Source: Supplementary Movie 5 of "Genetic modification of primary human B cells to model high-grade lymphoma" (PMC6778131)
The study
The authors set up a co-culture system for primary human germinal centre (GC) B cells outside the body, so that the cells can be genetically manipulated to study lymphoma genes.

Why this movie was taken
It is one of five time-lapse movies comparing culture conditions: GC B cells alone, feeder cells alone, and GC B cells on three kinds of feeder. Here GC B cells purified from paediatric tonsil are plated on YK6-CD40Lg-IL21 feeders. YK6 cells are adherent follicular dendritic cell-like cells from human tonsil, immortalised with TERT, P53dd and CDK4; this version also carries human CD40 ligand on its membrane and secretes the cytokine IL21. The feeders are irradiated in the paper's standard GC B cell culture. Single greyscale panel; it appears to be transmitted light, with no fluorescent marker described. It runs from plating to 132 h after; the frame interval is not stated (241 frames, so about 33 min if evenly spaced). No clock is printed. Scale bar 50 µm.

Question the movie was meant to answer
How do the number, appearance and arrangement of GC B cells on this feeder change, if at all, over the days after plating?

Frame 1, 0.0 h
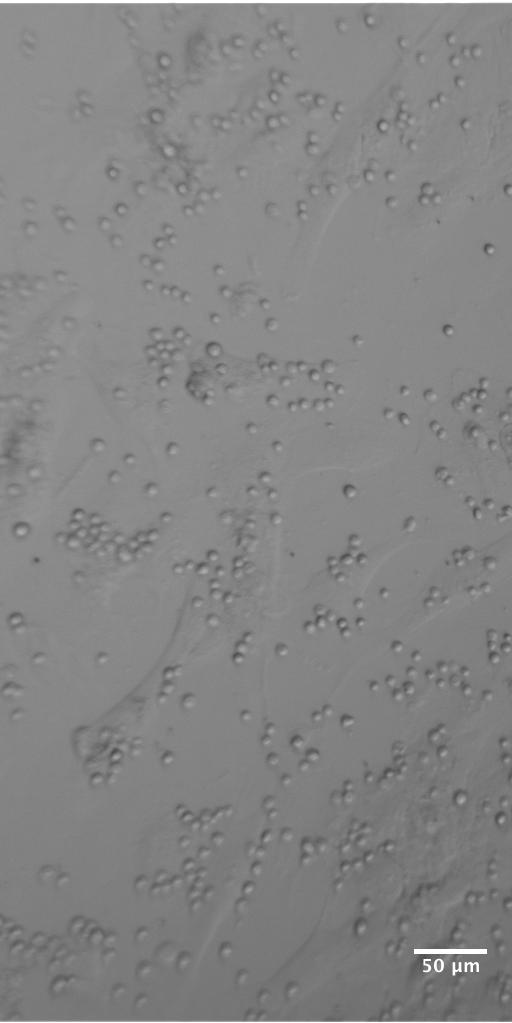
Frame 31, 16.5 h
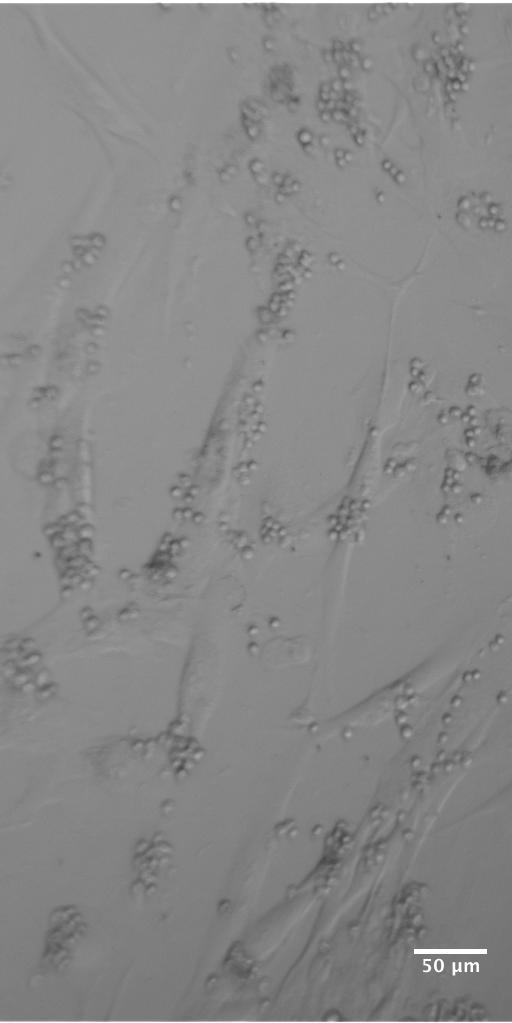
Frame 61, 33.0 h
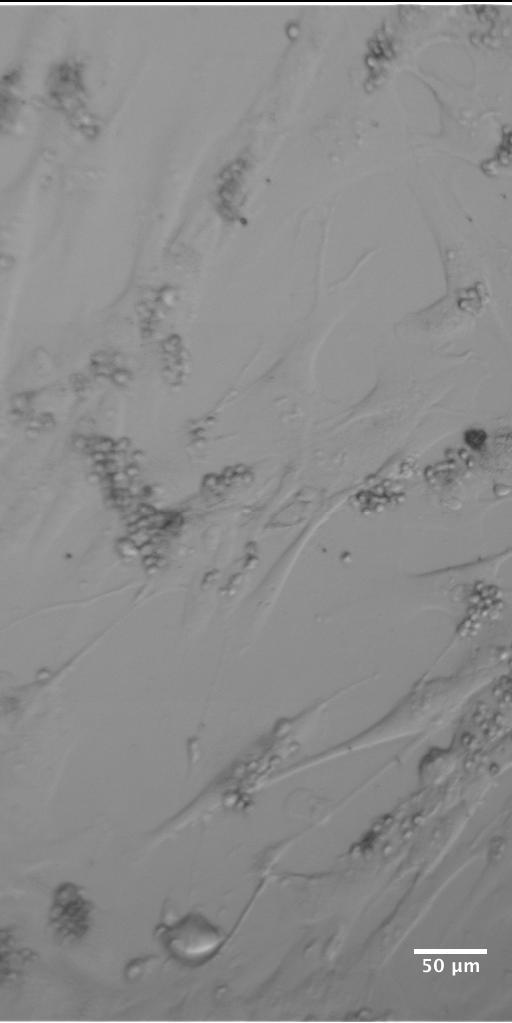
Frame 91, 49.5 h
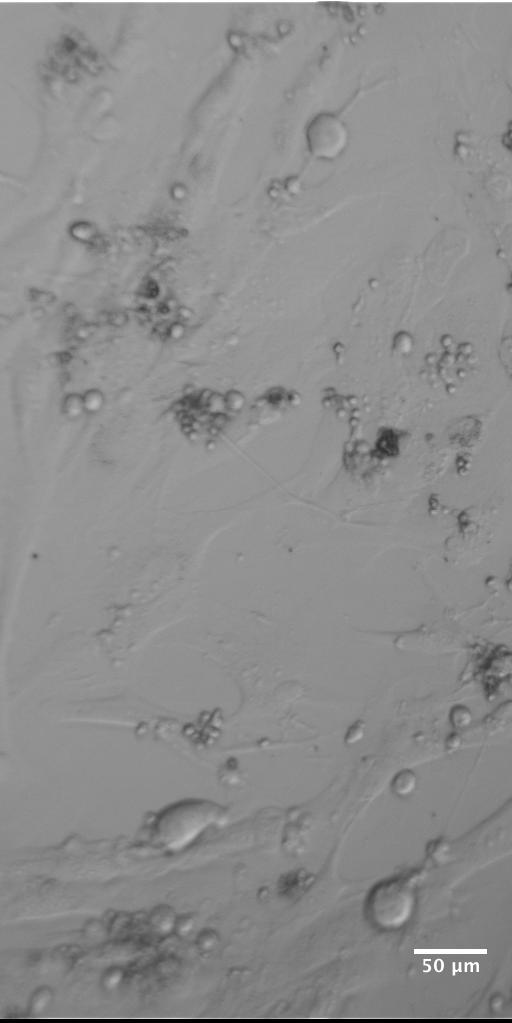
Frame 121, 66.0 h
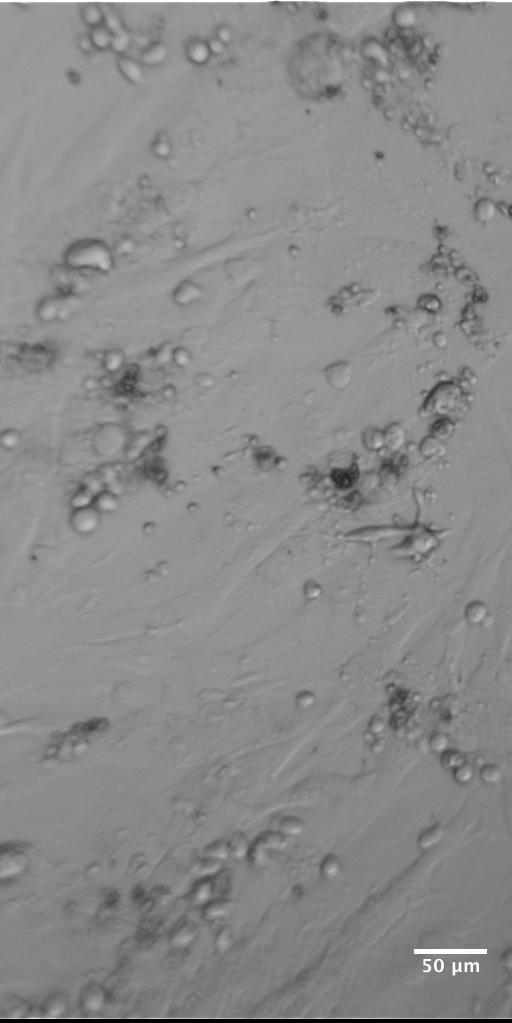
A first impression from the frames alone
Founders wait about two days before their first visible division, though GC B cells should already be cycling. Frames: no B cell division is resolved before about 48 h. Smooth small cells are lost first, blasts become conspicuous from roughly 38-44 h, and the first clear one-to-two replacement is at 48.4 h. The same lineage then cycles in about 9-10 h. Knowledge: tonsil GC B cells are among the fastest-cycling human cells, while quiescent B cells typically need a day or more of growth before a first division. Inference: the population that fills the dish may not descend from cells cycling at plating. Founders could be light-zone-like cells that had to re-enter the cycle, cells that stalled during purification, or rare naive or memory B cells surviving the purification. The last would matter for a model meant to represent GC B cells. Divisions hidden in early clusters are the main alternative.

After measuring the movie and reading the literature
Cultured tonsil B cells: first clear divisions late
When human germinal centre B cells were put on helper cells, most small round cells were lost from view within about 35 hours, a few large cells appeared from about 25-30 hours, and the first three divisions we could make out came at about 47-48 hours, but earlier hidden divisions were not excluded.

The decisive test, following cells from plating to their first division, could not be done: 0 of about 262 starting cells were tracked that far. What follows is a timing of visible events, not proof of a silent period.

GC B cells start as mostly small round cells, about 7-8 µm, with a few larger ones (6 of 262 detected). They cluster within hours. Detected round cells fall to 46 at 27 h and 22-35 at 32-36 h. Clustering exaggerates this, and death is inferred from shrinkage and granularity.

Large smooth cells appear earlier than the first reader said. Two are visible before 38 h, from about 25-28 h and from 30 h; neither divides while visible, and both are lost among other cells. The cited division at 48.4 h is real, but two others precede it, at 47.9 h (clear) and 46.8 h (probable). In one lineage, one daughter divides 8.8 h later and the other after about 10-11.5 h.

Several results cut against a clean two-day wait. Candidate pairs occur in Movie 5 at 39-45 h, and in Movie 4 neighbouring blasts at 33-40 h might be sisters. The larger cells present at plating might be founders, without regrowth of small ones. Round-cell counts at 36-45 h are higher on plain feeder (62-69) than here (32-41), so counts alone do not show rescue. Hidden divisions are thus a strong rival.

Early loss and blasts recur without IL21 (Movie 4); its first-division time is unresolved. Expansion is absent on plain feeder and without feeder, one movie each. Early loss followed by growth of a CD40-supported few is still the simplest account, at about 55%.

Founder identity is untested. The purification depleted IgD+ and CD44+ cells, and 95-97% carried GC markers; the authors report many IgG+ starting cells. These favour GC founders over contaminants, without excluding the latter.

The paper does not report the lag: Fig. 1c begins at day 3. The nearest paper opened, on naive blood B cells with YK6, finds division beginning at day 3 under other stimuli. A lag before first division is therefore familiar; what is left is a rough live-imaging time for three divisions in this culture. An EdU pulse at 0-48 h would settle whether earlier divisions were missed.

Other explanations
(1) Hidden or missed earlier divisions, about 35%. For: clustering, 33 min frames, blasts from 25-30 h, candidate pairs in Movies 4 and 5 at 33-45 h, no exhaustive search. Against: 0 of 2 early Movie 5 blasts divided while visible; detected counts only fall to about 32-36 h, which is weak because hidden cells are not counted.
(2) Naive or memory contaminants as founders, about 7%. For: 3-5% of cells lie outside the GC gates in Fig. 1a, enough in number. Against: IgD/CD44 depletion and later IgG dominance. Naive-enriched blood B cells began dividing at day 3 in PMC13673512, but with other stimuli, so this is only a loose comparison.
(3) Plating delay, frame-interval error or field choice, about 3%. Movie 4 looks similar but was probably run in parallel.
Premise that plated GC cells should divide at once: tested weakly. In Movie 1, 0 of 3 larger cells followed for about 2-5 h were seen to split (one became irregular), and counts were roughly flat (292, 314, 309, 300, 296 over 5 h); these cells were unsupported. TESTS THAT CANNOT BE RUN HERE: EdU pulse or FUCCI at 0-48 h, viability dye, subset barcoding, day 0 against day 5 immunoglobulin sequencing.

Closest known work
Nearest opened: PMC13673512 (passages). YK6-based study; dye dilution in naive-enriched blood B cells shows activation (CD69) by day 2 and division beginning at day 3. Same: a pre-division lag. Differs: blood naive cells, anti-IgM/CpG/soluble CD40L, no GC cells. Left as new: only a live-imaging time for three first-visible divisions of tonsil GC B cells on a CD40Lg-IL21 feeder. PMC6139340 (opened, passages): mouse B cells, later generations, modelled mean division time 15.6 h at the highest anti-CD40 dose; no first-division time for GC cells. PMC6778131 (source, opened): growth from day 3. PMC12304294 and PMC12139899: search openings only, not opened. No paper timing the first division of purified human GC B cells was found in 7 searches of open titles and abstracts, which is a limited search.

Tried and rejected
Lineage tracking from plating was not attempted (cells move too far between frames and cluster). Template counts were checked by overlay on 3 frames: they find isolated cells and several blasts but miss clustered ones, and give up to 6 large false hits without B cells. Frame 60 counts dip in several co-culture movies and were not relied on alone. Rejected as unclear: objects beside a rounded feeder at 39 h; bottom-left cells at 40-45 h; a possible split at the left edge at 3.3-3.9 h, where a neighbour was already present and cells leave the field; a pair in Movie 1 frame 2 with no identifiable mother; paired blasts in Movie 4 at 33-40 h. These remain possible divisions. My earlier statement that no blast-sized pairs were seen early is withdrawn.

